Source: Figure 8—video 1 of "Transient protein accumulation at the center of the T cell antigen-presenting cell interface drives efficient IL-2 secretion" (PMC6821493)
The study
The authors film live primary mouse T cells (5C.C7 T cell receptor) as they contact antigen-presenting cells (APCs; CH27 B cell lymphoma cells), and ask how the localization of three adaptor proteins, LAT, SLP-76 and Grb2, at the T cell:APC interface relates to T cell activation.

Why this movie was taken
It is the reference example for unmodified Grb2. T cells are retrovirally transduced with Grb2-GFP; APCs are loaded with 10 µM MCC peptide and costimulation is not blocked ('full stimulus'). Top panel: differential interference contrast. Bottom panel: matching top-down maximum projection of the 3D GFP stack, in rainbow-like false color (blue low, red high). Only the T cells were transduced with GFP. Spinning disk confocal, 37°C, one time point every 20 s, played at two time points per second, so many file frames repeat. No clock or scale bar is visible in the two frames supplied.

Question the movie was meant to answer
How is Grb2-GFP distributed in a T cell before and after it couples to an APC, and does this change with time?

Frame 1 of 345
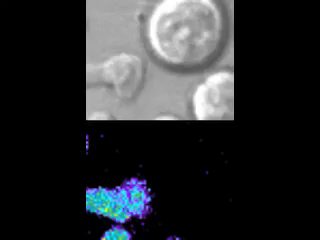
The T cell has not yet coupled to an APC, so this frame shows Grb2 before antigen contact. The large, round, GFP-negative cell is most likely a CH27 B cell lymphoma cell, which presents MCC peptide on MHC class II to the 5C.C7 receptor. In T cells generally, receptor engagement activates Lck and ZAP-70, which phosphorylate the membrane adaptor LAT. Grb2 is cytosolic; its SH2 domain binds LAT phosphotyrosines, while its SH3 domains carry partners such as SOS, feeding Ras signalling and helping crosslink LAT into clusters. Grb2-GFP therefore reports where such docking sites form, and the movie asks whether, where and for how long it gathers at the interface.

For now, the neighbouring T cell is elongated, with a thin, spread front toward the APC and a body trailing away, the polarized shape of a crawling cell. A gap still separates the two cells. Grb2-GFP fills the T cell at low to moderate levels with no cap at the front, as expected for a largely cytosolic adaptor lacking local docking sites. The weaker signal at the front margin probably reflects how little cytoplasm the thin lamella holds, and the slightly stronger patches in the body are no more than mild unevenness.

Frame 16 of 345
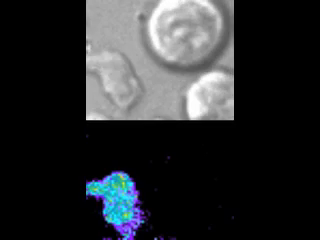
The T cell is still crawling and has not coupled to the APC. Between two recorded time points, probably a single 20 s step, it swings its front: the broad lamella that faced the APC gives way to a tapered protrusion running alongside it, while the body bunches up behind and narrows into a tail. Reorientation this fast is typical of motile T cells, in which actin polymerization builds a new front as myosin contraction pulls in the rear. The cell is probably scanning rather than homing in on this APC, and a clear gap remains between them.

Grb2-GFP moves with the cytoplasm. It fills the rounded body and tail at about the same level as before and is faint in the new protrusion, which supports the idea that thin lamellae simply hold less cytosol. The few brighter patches in the body have shifted without forming a cap, so protrusion alone does not visibly concentrate Grb2.

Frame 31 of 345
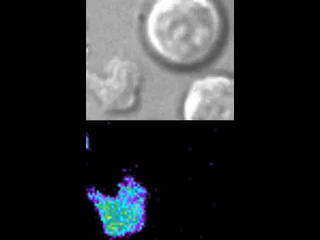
The T cell is still uncoupled, and it keeps remodelling its shape. Over what is probably one 20 s step, its main cytoplasmic mass shifts into the area where the thin protrusion lay, fitting the earlier reading of that protrusion as a front. The narrow tail thins and loses GFP signal, as expected if rear contraction is pushing cytosol forward. The cell also has a thin, folded lobe on the side nearer the large APC, separated from the remaining tail by a deep notch. This could be a new actin-driven ruffle or a part of the old body left behind as it empties; one step cannot tell them apart. A clear gap still separates the T cell from both round, GFP-negative cells.

Grb2-GFP again follows cell thickness: it is strongest in the bulky body and weak in the lobe and tail. The former bright patches have not persisted in place, so they probably were not stable signalling assemblies.

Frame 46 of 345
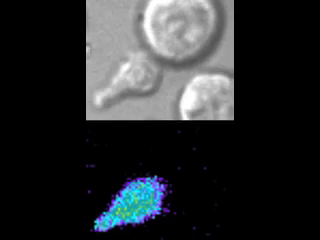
The T cell has closed the gap and brought its front up to the large APC, probably making first contact or about to. It has taken the hand-mirror shape of a polarized lymphocyte: a broad, thin-edged front at the APC, a rounded body that probably holds the nucleus, and a narrow, knobbed tail (uropod) behind. This step settles the earlier ambiguity: the folded lobe was the new front, and the region that held the bulk of the cytoplasm has narrowed into the tail. Actin-driven advance and myosin-driven rear contraction would explain this.

Grb2-GFP still fills the cell at roughly its earlier level, strongest through the mid-body and weaker at the margin facing the APC. Grb2 therefore has not gathered where the cells meet, so any contact is probably too new for enough LAT phosphotyrosine sites to have formed there. DIC shading at the APC edge hides whether the membranes truly touch.

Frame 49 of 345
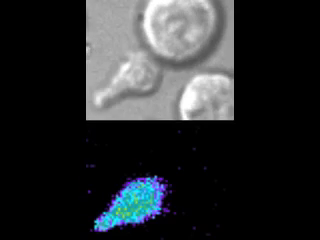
The T cell and its Grb2 did not visibly change: cell outline, tail and even the fine grain of the Grb2-GFP signal match the previous frame, so this is almost certainly the same recorded time point shown again. No biological time has passed, and the stillness should not be read as the T cell stopping on the APC or as Grb2 staying put after contact.

The state therefore stands as before, with the T cell's front up against the large APC and Grb2 still spread through the cytoplasm, without enrichment at the facing edge. Whether coupling has begun, and whether LAT docking sites then draw Grb2 to the interface, can only be judged from the next new time point.

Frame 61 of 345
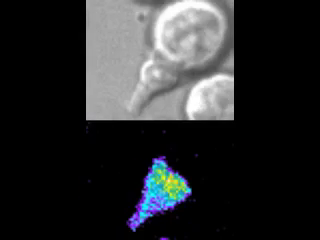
The T cell has now coupled to the large APC, and Grb2 has begun to gather on the contact side. In one 20 s step, its front has spread into a broad face against the APC, with the body drawn up behind and the uropod still extended. The spreading probably combines actin-driven protrusion with integrin adhesion.

Grb2-GFP is now polarized: its signal in the APC-facing half exceeds anything seen before contact, peaking near the middle of the interface, while the rear body and tail have dimmed. Thin protrusions were dim earlier, so this rise at the front is not simply crawling polarity. The likeliest cause is TCR triggering by MCC peptide, with phosphorylated LAT capturing Grb2; CD28, free to signal here, can also dock Grb2's SH2 domain (PMC3787023). The enrichment reaches well into the cell rather than tracing the membrane. In this same T cell:APC system a folded interface and an actin-rich lamellum extend several micrometres into the T cell during early coupling (PMC4523204), so depth alone does not argue against recruitment. Cytosol pushed forward or a tilted interface could still contribute, and persistence at later time points would favour binding.

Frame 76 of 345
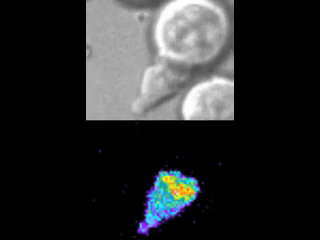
The T cell is consolidating its contact with the APC, and Grb2 is accumulating there more strongly. Over one 20 s step, the broad Grb2-GFP enrichment sharpens into a brighter band running along the contact side, with a small patch toward one flank and a larger one from the centre to the other flank. This persistence and sharpening favour Grb2 capture by phosphorylated LAT over cytosol merely being pushed forward. The patchiness could reflect LAT clusters, though single clusters cannot be resolved here.

The band sits slightly behind a dimmer rim, which appears to overlap the APC's edge. That rim is probably thin lamella reaching over or under the APC, so the interface is likely tilted in this projection. Plenty of Grb2 remains diffuse in the rear. The rear body has widened by roughly a fifth, but the cell is no shorter and its uropod is still extended, so the T cell keeps its crawling shape although it is already recruiting Grb2.

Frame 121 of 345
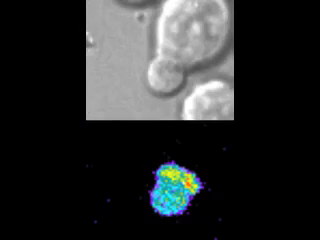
The T cell completes its switch from crawling to a stable couple, and Grb2 accumulation peaks early and then partly declines. Over three time points (about a minute), Grb2-GFP first concentrates into one strong central focus while the tail persists. In the next step the uropod is withdrawn, the cell shortens by about a fifth and the focus flattens into a band; now the rear is rounded and the enrichment forms two patches along the contact, strongest at one flank. In this system uropods are largely restricted to the first minute of coupling, and Grb2 typically peaks centrally at tight coupling and then moves only partly into a wider lamellum (PMC4523204), which this sequence resembles. Rounding probably reflects loss of migratory polarity as TCR signalling redirects the cytoskeleton.

Persistence through this shape change further supports capture at LAT phosphotyrosines. Diffuse Grb2-GFP in the rear has not dimmed, so bleaching alone does not explain the weaker focus; LAT clusters may be dispersing, or signalling there easing. Changing interface tilt could also contribute. The rear shows no nuclear shadow, so this diffuse pool probably includes the nucleus as well as the cytosol.

The region joining the round T cell body to the APC is GFP-positive, and the APC's curved border shows through it, so most of it is the T cell's own spread front lying over or under the APC.

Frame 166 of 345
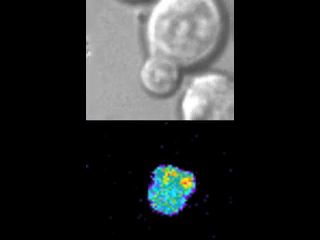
The T cell stays coupled and rounded, with no uropod re-forming, while its Grb2 pool narrows from much of the interface to a few sites. Over three time points (about a minute), Grb2-GFP first extends as an almost continuous arc along the contact. The arc then thins as one flank strengthens, leaving a compact flank focus and a weaker, broken patch, with near-diffuse signal between them. The flank focus persists at roughly steady peak intensity, so the earlier decline from the central focus is not a uniform loss. LAT docking sites are probably being maintained at that flank and dispersed or dephosphorylated elsewhere, although changing interface tilt could also redistribute the signal.

The T cell's spread front also narrows, suggesting partial retraction after maximal spreading. The APC's rounded border still crosses the region between the two cell bodies, so the T cell continues to overlap the APC's edge.

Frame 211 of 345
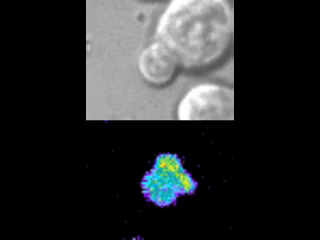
The T cell stays coupled, keeping Grb2 at the contact for about three minutes now, although the enrichment fluctuates and ends this minute weaker. Grb2-GFP first strengthens again toward the centre and other flank as the APC-facing front re-broadens, then two strong foci sit along one arc. In the last step their peaks drop, leaving a moderate band in two stretches. The earlier narrowing to one flank and the front's retraction were therefore transient.

LAT docking sites are probably being formed and dephosphorylated or dispersed continually, so Grb2, which binds reversibly, redistributes between them. The final drop coincides with the APC and T cell shifting relative to each other, so a changed view of the interface could contribute; cytosolic signal is about unchanged, arguing against simple bleaching.

The T cell's front now projects beyond its round body at both flanks, with Grb2 following the oblique boundary with the APC. This fits a spread contact, probably held by actin and integrins, with no uropod re-forming.

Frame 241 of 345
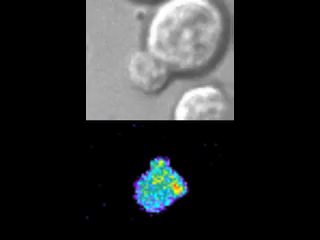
The T cell remains rounded and coupled after about four minutes, and Grb2 recovers along the contact before narrowing again to one main site. Over probably two time points (about 40 s), Grb2-GFP first re-forms a nearly continuous band, peaking toward the flank nearer the second GFP-negative cell. The band then breaks up, leaving a compact focus at that flank and weaker patches near the centre and in the small lobe at the other flank.

The rebound shows that the previous drop was not lasting loss of signalling, and argues further against bleaching. Local turnover of phosphorylated LAT probably lets reversibly bound Grb2 fade at one site while persisting at another. The APC also shifts relative to the T cell, so changed interface tilt may contribute.

The far-flank lobe narrows and the cleft beneath the bright flank fills in, probably as actin at the contact edge remodels and the body settles toward the APC. No uropod returns.

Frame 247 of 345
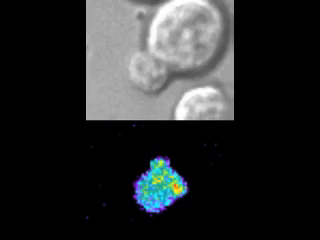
The T cell, its contact with the APC and its Grb2 show no visible change: the cell outlines and even the fine grain of the Grb2-GFP signal match the previous frame, so this is almost certainly the same recorded time point shown again. No biological time has passed, and the unchanged flank focus is therefore not added evidence that Grb2 is stably held there.

The state stands as before, with a rounded, coupled T cell, Grb2 concentrated at one flank of the contact, weaker patches near the centre and in the far-flank lobe, and much of the pool still cytosolic. Whether the flank focus outlasts the other sites, as local maintenance of phosphorylated LAT would predict, or fades while Grb2 gathers elsewhere, can only be judged from the next new time point.

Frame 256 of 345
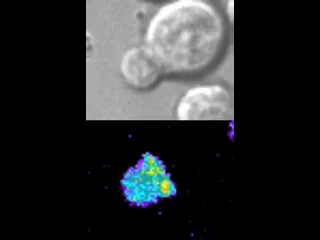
The T cell stays coupled and keeps its main Grb2 site at the flank nearer the second GFP-negative cell. Over probably one 20 s step, its rounded body shifts away from the APC, and the flank focus moves with it. The focus lengthens along the contact while its peak drops slightly. Its survival through this shift fits docking sites held in the T cell's contact membrane, probably phosphorylated LAT, and makes a chance effect of viewing angle less likely. The weaker central patch now lies nearer the far-flank lobe, with near-cytosolic signal between it and the focus, so Grb2 remains in two separate zones.

The cleft below the bright flank reopens and the far-flank lobe broadens at its base, so the earlier settling of the body toward the APC was transient. The spread contact edge probably stays adherent as cortical tension rounds the body behind it.

A dim GFP-positive cell, probably another transduced T cell, enters beyond the APC, without visible contact yet.

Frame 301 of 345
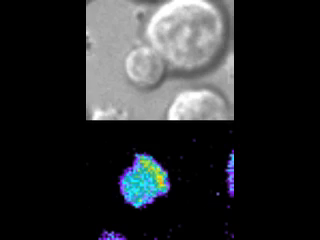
The T cell remains coupled and rounded after more than five minutes, and Grb2 spreads back out along the contact from the single flank site. Over three time points (about a minute), the compact flank focus first gives way to a weaker band as the T cell's contact face flattens; this is the weakest Grb2 enrichment since coupling. Grb2-GFP then sharpens into a narrow, beaded line close behind the APC-facing edge, and finally becomes a broader band, strongest between the centre and the former focus's flank.

The flank focus was therefore the dominant site for only about 40 s. Phosphorylated LAT is probably turning over along the whole interface, with reversibly bound Grb2 following; individual LAT condensates in T cells on artificial membranes last about 30 s on average (PMC9718779). The edge-following line fits membrane recruitment better than pooled cytosol, though a more side-on view of the interface could also sharpen it. Diffuse signal persists in the rear, so recruitment remains partial.

The projecting edge at the favoured flank is drawn in as the contact face flattens, then pushes out again in the next step, while the far-flank lobe stays tapered. The contact edge is probably still being remodelled by actin, with no lasting compaction. Other dim GFP-positive cells, probably T cells, appear nearby without visibly joining this couple.

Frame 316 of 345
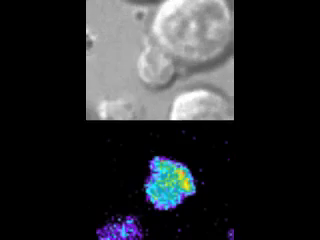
The T cell stays coupled after more than five minutes, but its contact edge remodels and Grb2 concentrates again toward the flank nearer the second GFP-negative cell. Over one 20 s step, Grb2-GFP fades to near-diffuse levels toward the far flank and gathers into two adjoining foci from near the centre to the favoured flank. They sit behind a dimmer front rim, probably thin T cell lamella overlapping a tilted interface.

This flank is not continuously occupied, but it is repeatedly favoured. TCR triggering may recur there, renewing phosphorylated LAT while sites elsewhere turn over.

The T cell body looks less round, with a tapered projection along the APC at the far flank and a small bump beneath the APC's border at the favoured end of the contact, probably the T cell's own spread edge. The GFP-positive front is only slightly wider than before, so this is more likely local actin remodelling at the contact edge than strong new spreading. The couple also shifts, and its DIC and GFP positions do not align exactly, so the foci cannot be placed precisely against the APC's edge. No clear uropod returns.

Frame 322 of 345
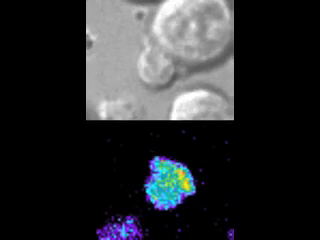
The T cell, its contact with the APC and its Grb2 show no visible change: the cell outlines, the tapered far-flank projection and even the fine grain of the Grb2-GFP signal match the previous frame, so this is almost certainly the same recorded time point shown again. No biological time has passed, and the two adjoining foci are therefore not added evidence that Grb2 is stably held near the favoured flank.

The state stands as before, with a coupled T cell that has lost some of its roundness, Grb2 concentrated from near the centre to the flank nearer the second GFP-negative cell, and a large cytosolic pool behind. Whether these foci persist, as renewed LAT phosphorylation at that flank would predict, or spread back along the contact as the earlier flank focus did, can only be judged from the next new time point.

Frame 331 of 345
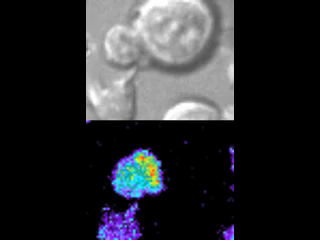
The T cell stays coupled at close to six minutes, and Grb2 spreads back along most of the contact. Over one 20 s step, Grb2-GFP regains a strong focus toward the far flank, where it had faded to near-diffuse levels, and with the centre and favoured flank it forms a beaded arc. The area of strong enrichment nearly doubles without clear loss from the favoured side, except perhaps at its outermost edge. This suggests renewed recruitment, probably to freshly phosphorylated LAT, rather than one cluster sliding along the interface. Diffuse Grb2 still fills the rear.

The T cell also swings by roughly 30° around the APC's edge, and its body rounds up again as the tapered projection is drawn in. The contact keeps its Grb2 through this movement, although a more side-on view could sharpen the arc.

A dim GFP-positive cell, probably another T cell, sends a thin protrusion to the lower edge of the couple's junction. In DIC its tip reaches the junction, but its GFP ends short of the couple and shows no Grb2 enrichment. Whether the membranes touch is unclear, because the thin tip holds little Grb2-GFP and the cells moved between the two recordings.

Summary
The T cell scans as a crawling cell, couples to an APC and then recruits part of its diffuse Grb2 to the contact. The movie holds 23 time points, taken as 20 s apart. For the first 40 s the T cell remodels its front and tail with Grb2-GFP unpolarized, and it reaches the APC at about 60 s. By 80 s it has spread against the APC and Grb2 is enriched on that side. Grb2 peaks as a central focus at about 120 s, while the uropod is withdrawn by about 140 s.

From then until about 440 s, the T cell stays coupled and mostly rounded. Its Grb2 alternates between bands, paired foci and a single flank focus on top of a net decline: by the display scale, strong enrichment covers about 20% of the T cell's outline at 120 s, 7% at 360 s and 15% at 440 s. The diffuse pool stays about equally bright, which argues against simple bleaching. That pool probably includes the nucleus, since no nuclear shadow appears here, whereas the SLP-76-GFP movie from the same study shows one. From other work, TCR triggering leads to LAT phosphorylation, Grb2 clusters together with LAT, and single LAT condensates last about 30 s on average on artificial membranes (PMC9718779). Turnover of such sites would explain the fluctuations, which 20 s sampling follows only coarsely, but neither LAT nor its phosphorylation was imaged, and CD28 can also dock Grb2 (PMC3787023). Actin, myosin and integrins probably drive the shape changes.

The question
Before coupling, Grb2-GFP fills the T cell with only mild unevenness and no front cap (frames 1–49). After coupling, it is partly enriched at the APC side, broadly at first (frame 61), then as a band and a strong central focus (frames 76–91). The enrichment lasts about six minutes but its pattern changes: split foci (166), a dominant flank focus (241–256), a weak band then a beaded line (271–286) and a beaded arc along most of the contact (331). An early central peak followed by partial spread fits Grb2 in many couples of this T cell:APC system, where Grb2 moves only partly into a transient lamellum and keeps substantial central enrichment for minutes (PMC4523204).

The movie answers clearly for this one cell that Grb2 redistributes and that the pattern changes with time. It answers only partly where Grb2 sits within the interface, because top-down projection and a tilted contact blur centre, edge and depth.

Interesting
1. Grb2 repeatedly returns to the flank nearer the second GFP-negative cell (121–166, 226–256, 316). This could mark recurrent TCR triggering, denser peptide–MHC or favourable viewing geometry. Confidence in the recurrence is moderate, in its cause low. Imaging Grb2 with LAT and TCR reporters, reconstructing the interface face-on across many couples, would test it.

2. Grb2 enrichment appears while the uropod is still extended (61–91), about a minute before the T cell rounds up. Early signalling may help dismantle crawling polarity: elsewhere, TCR signalling acts through Rac to reduce the phosphorylation of the ezrin/radixin/moesin proteins needed for the uropod (PMC2928276). The order is fairly certain here, causation is not. Rac and ezrin/radixin/moesin reporters, with acute Src-family kinase inhibition after contact, would test it.

3. The far flank regains Grb2 while the favoured flank is largely kept (316 to 331). Sites may recruit independently from the large diffuse pool instead of exchanging one limited bound pool. Confidence is low, since this is one 20 s step with a changing view. Faster 3D imaging and photobleaching of one focus would measure exchange.

